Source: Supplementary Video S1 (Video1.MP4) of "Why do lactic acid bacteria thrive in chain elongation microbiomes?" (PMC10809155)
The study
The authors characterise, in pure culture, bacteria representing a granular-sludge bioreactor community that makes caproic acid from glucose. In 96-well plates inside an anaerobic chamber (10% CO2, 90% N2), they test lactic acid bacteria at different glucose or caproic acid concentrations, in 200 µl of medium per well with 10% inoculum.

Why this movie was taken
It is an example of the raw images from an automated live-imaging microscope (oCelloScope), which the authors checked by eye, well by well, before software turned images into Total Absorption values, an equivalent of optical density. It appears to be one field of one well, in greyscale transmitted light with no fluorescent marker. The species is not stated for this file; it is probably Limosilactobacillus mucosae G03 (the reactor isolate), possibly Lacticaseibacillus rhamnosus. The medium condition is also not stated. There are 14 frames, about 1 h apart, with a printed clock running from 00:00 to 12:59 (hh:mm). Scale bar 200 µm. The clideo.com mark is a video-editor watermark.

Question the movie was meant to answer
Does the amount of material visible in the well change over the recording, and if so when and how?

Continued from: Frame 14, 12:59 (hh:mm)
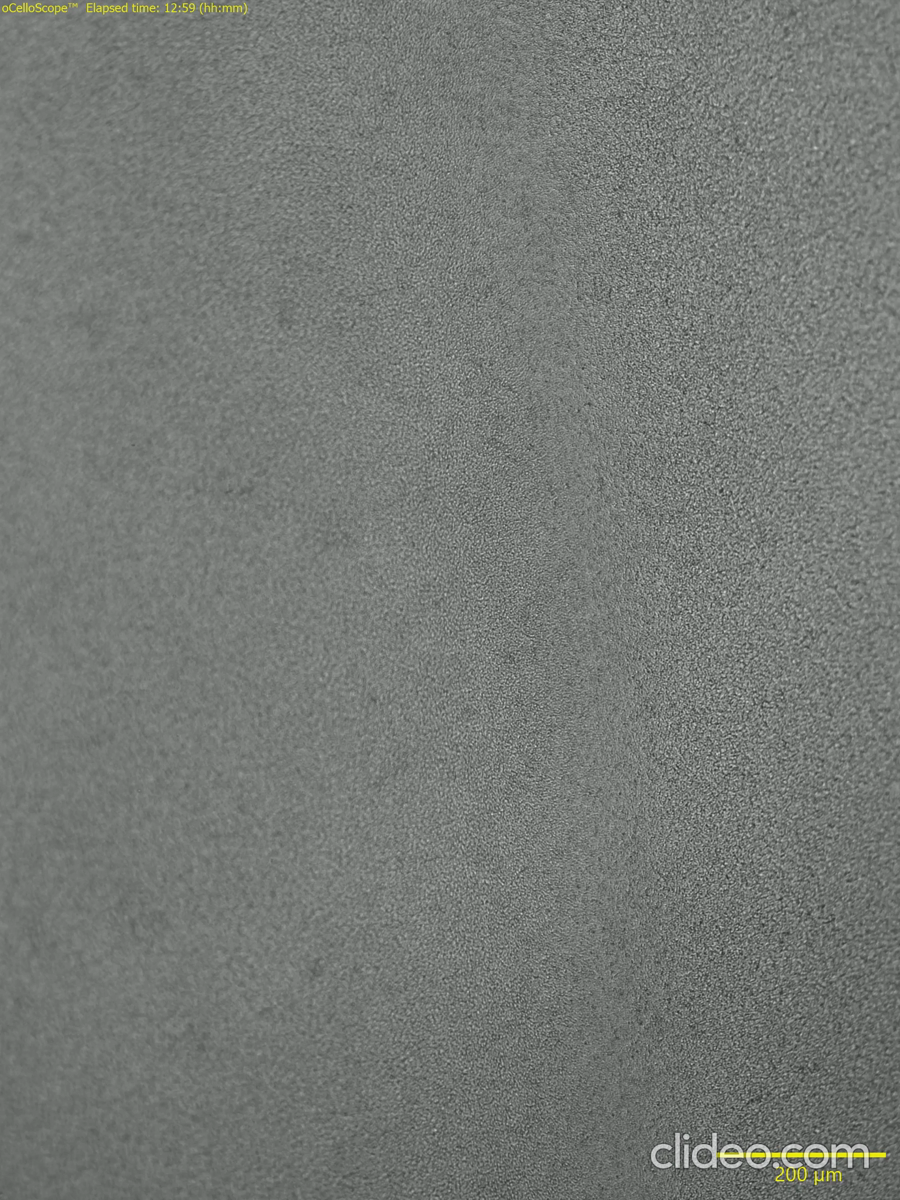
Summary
Non-motile lactic acid bacteria, probably *L. mucosae*, ferment sugar to lactate, gain ATP largely by substrate-level phosphorylation and divide until acid or spent sugar stops them. Here a sparse inoculum of specks, short rods and a few filaments (00:00) more than doubled in number by 01:00 and was nearly fourfold by 02:00, probably through settling plus growth. Longer kinked chains then joined the short rods, probably because daughters stayed joined after division, and cover rose about 1.7-fold per hour until 03:59. The chains made a loose mesh by 03:59, a nearly continuous carpet by 05:59 and a confluent layer by about 07:59. After that the surface looked much the same, but the whole field kept dimming by about 3% per hour, easing to about 2.5% in the last hour, and the fine grain kept changing. Cells were therefore probably still being added, at a falling relative rate, as acid built up or sugar ran down; neither was measured. No large-scale clearing or detachment appeared. Viability and fermentation are unknown.

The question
Yes, bacterial material increases greatly. The 00:00, 03:59 and 07:59 frames show scattered cells, then meshed chains, then a closed layer. Most of the rise in cover comes in the first six hours, and cover saturates by about eight. Light loss tells a different story: about 10% at 05:59, 18% at 09:59 and 25% at 12:59, with no clear plateau. Steady lamp drift cannot be excluded, but if the loss is scattering by cells, biomass keeps rising to the end, more slowly in relative terms. As to how, longer chains, a constant factor of increase from 01:00 to 03:59 and additions beside existing cells support growth (cover doubling in roughly 75 to 80 minutes), while settling also contributes, probably most in the first two hours. That figure is for cover at one plane, not a true growth rate, and the effect of glucose or caproic acid cannot be read from one well.

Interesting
First, cover saturates hours before the light loss does. A cover-based reading would call the culture stationary at about eight hours, whereas absorption suggests continued growth in depth or suspension. I am moderately confident. A cell-free well imaged alongside, plus counts from mixed replicate wells after 08:00, would test it against lamp drift.

Second, the bacteria form kinked chains (02:00-03:59). This could mean incomplete daughter separation, perhaps from low cell-wall hydrolase activity, as in *L. rhamnosus* GG lacking Msp1 (PMC3281093), or a stress response. I am fairly confident of chaining, but not of its cause. Membrane and wall staining at higher magnification, across glucose and caproic acid levels, would test it.

Third, many cells appear in empty spots in the first hour. Settling could inflate early apparent growth and hide a lag. I am moderately confident. Non-growing cells in the same well format would separate the two.

Fourth, the chains merge into an even carpet (03:59-07:59), and dense knots at 04:59 loosen or blend in, though some denser patches persist. Self-aggregation may be weak, which would matter for an isolate from granules; partner species or flow might be needed. My confidence is low. Auto-aggregation, gentle-wash and co-culture assays would test it.

